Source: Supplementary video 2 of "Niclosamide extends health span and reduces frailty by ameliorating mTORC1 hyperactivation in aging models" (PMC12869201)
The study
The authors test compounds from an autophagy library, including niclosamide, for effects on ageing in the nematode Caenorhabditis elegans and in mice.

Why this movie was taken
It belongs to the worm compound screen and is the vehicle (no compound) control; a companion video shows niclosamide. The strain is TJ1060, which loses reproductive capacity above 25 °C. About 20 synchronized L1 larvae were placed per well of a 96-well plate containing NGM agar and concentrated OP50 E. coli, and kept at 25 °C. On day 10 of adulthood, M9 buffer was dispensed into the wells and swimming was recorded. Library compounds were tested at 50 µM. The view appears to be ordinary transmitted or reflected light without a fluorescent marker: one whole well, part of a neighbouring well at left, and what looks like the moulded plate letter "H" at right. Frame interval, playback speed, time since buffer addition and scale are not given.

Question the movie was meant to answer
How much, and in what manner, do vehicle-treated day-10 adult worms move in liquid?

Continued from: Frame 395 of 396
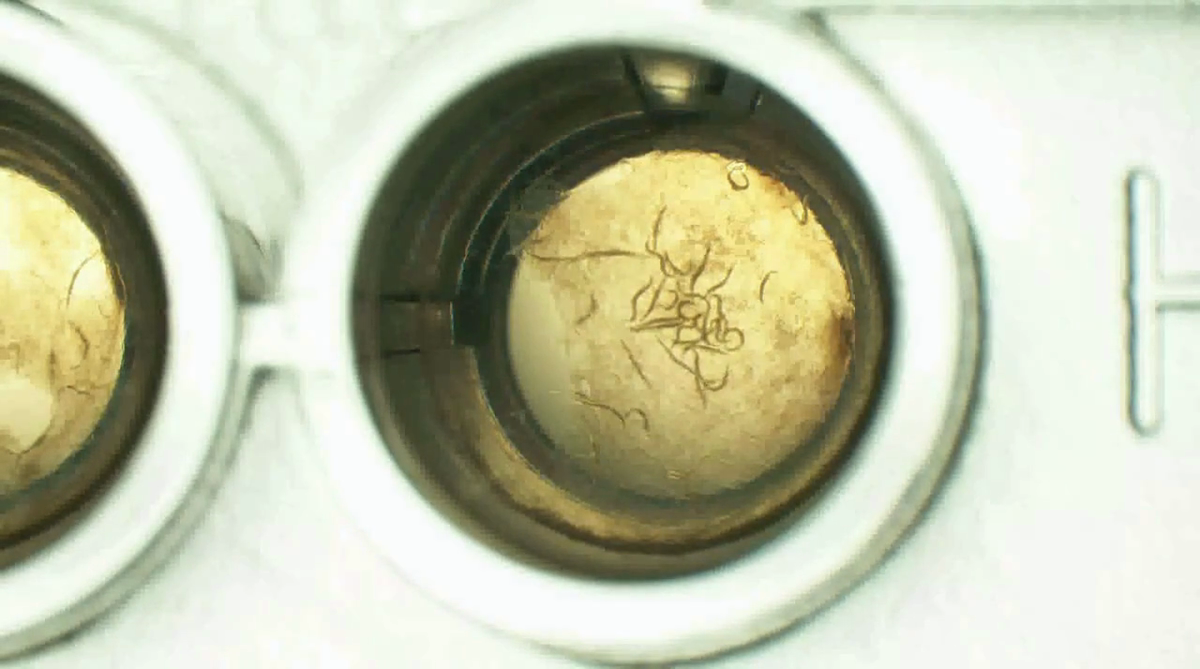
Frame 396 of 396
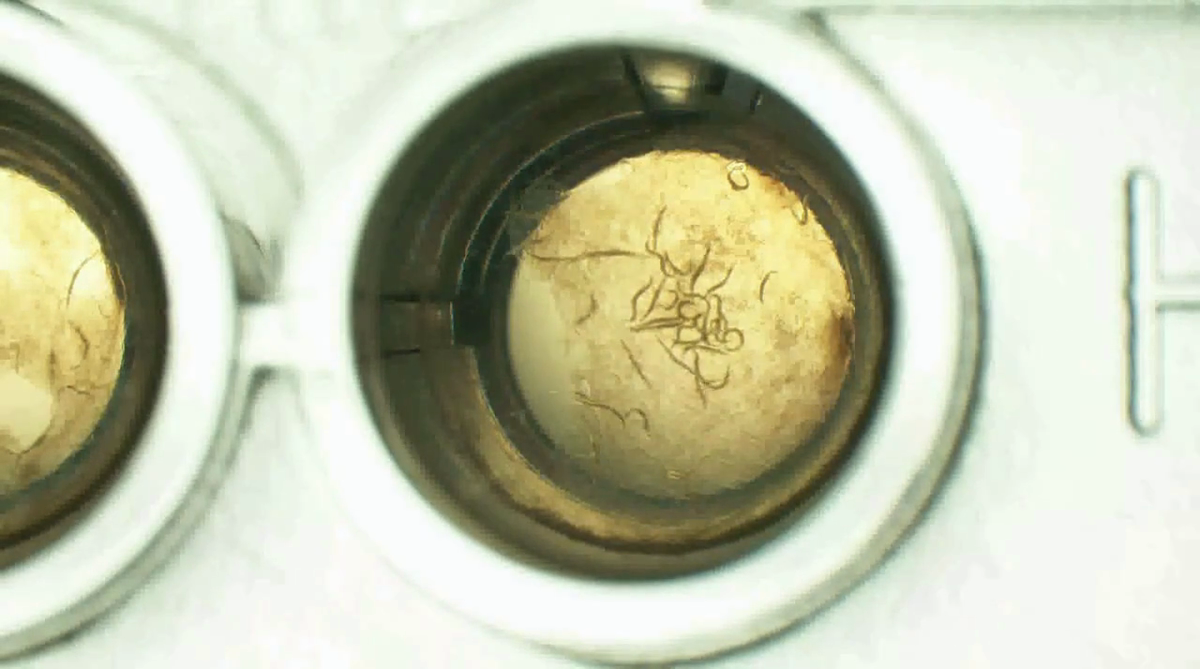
The worms do not visibly change over this single frame step. The lower-centre worm keeps its hook, the right-hand body its ring and the curled body in the middle its squarer shape. The hook's free end may sit very slightly farther out, but that is too small to call a stroke. One frame is too short to tell a held contraction from a slow one, and it adds nothing about whether the isolated straight worm is alive.

Without a frame interval, no stroke here can be called slow in real time. What the movie does support is relative: the lower-centre worm sends a bend along its body about every forty to fifty frames, while other worms take far longer over a single change or hold one posture for dozens of frames.

The vehicle baseline is therefore a mixed population: a few worms flex repeatedly in place, others bend occasionally, and some show no response. Weakened motor neurons or muscle probably contribute, but judging niclosamide's effect needs the companion movie with matched timing and counts across many wells.

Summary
These day-10 worms bend when motor neurons shorten body-wall muscle on one side while the other side relaxes, with the pressurised, elastic cuticle helping the body straighten. Only frame numbers are available as times. Roughly twenty worms lay mid-well at frame 1, many in a loose tangle. The lower-centre worm was the most rhythmic: a bend formed at its free end, travelled to the other end in about 20 frames, faded and was replaced, roughly every 40–50 frames. Nearly all its bends were on one side, with opposite bends at about 22–50 and 216–246; the second made one cycle longer. A tapered end at the lower left of the tangle swung at a similar rhythm until about 200, then more slowly, and was drawn under the tangle after about 295. A slender worm in the middle looped by 67, coiled by 86–109, held to about 137, and opened steadily by 193, so its bend was reversible. The outer worm of the parallel pair, clear of the tangle, went from straight to arc (by 109) to S (by 204) to a sharper bend, one gradual reversal. The right-hand body held a curl (86–133), opened, and wound into a ring by 385–395. The isolated straight worm and a small curved worm never moved by more than a small fraction of a body width. The tangle stayed in place, although a worm at the well's edge slid inward a short way along its own track. Ageing of nerve or muscle probably contributes, but the movie does not separate them.

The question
The movie answers this partly. The manner is fairly clear: vehicle-treated worms flex unevenly and out of step, with almost no travel. Some bends are held, but the most active worm sends true travelling bends along its body (67–86, 97–128, 137–165), so the circuit for passing a bend from segment to segment still works in at least one animal. I saw no rapid, alternating whole-body thrashing in any worm. In other work, ageing lowers swimming wave rate and travel and raises curling and left-right asymmetry (PMC4102393), and the coil and the one-sided strokes here resemble that. How much they move is only relative: a handful of worms account for most of the motion, and without a frame interval there is no stroke rate. Overlap prevents reliable counting, and this is one well. In the companion niclosamide movie, worm postures change more over the same number of frames, but playback there may not match, the well looks different, and the comparison is one well each. Neither age-related decline nor drug effect can be measured here.

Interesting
First, individuals of one synchronized cohort differ greatly, from rhythmic bending to no response. This could reflect uneven ageing, pausing or death. I am confident of the difference, not its cause. House worms singly, track them from early adulthood, and prod still ones to test viability.

Second, the most active worm bends mostly to one side: each bend travels normally, but the opposite half of the stroke is usually missing. Weaker muscle or motor input on one side could do this; so could a neighbour or the agar blocking that side, and its visible length is only about half that of the straight worm, so part may be hidden. I am confident of the bias in this worm, not of its cause. Calcium imaging of dorsal and ventral muscle in isolated old worms, with optogenetic stimulation of each side, would help.

Third, the most obvious activity is in the tangle, while several separate worms are quieter. Touch from neighbours may provoke bending, or active worms may simply become entangled. Confidence is low, because the parallel pair's outer worm also bends. Compare single and crowded worms, including touch-insensitive *mec-4* mutants, at matched buffer depth.

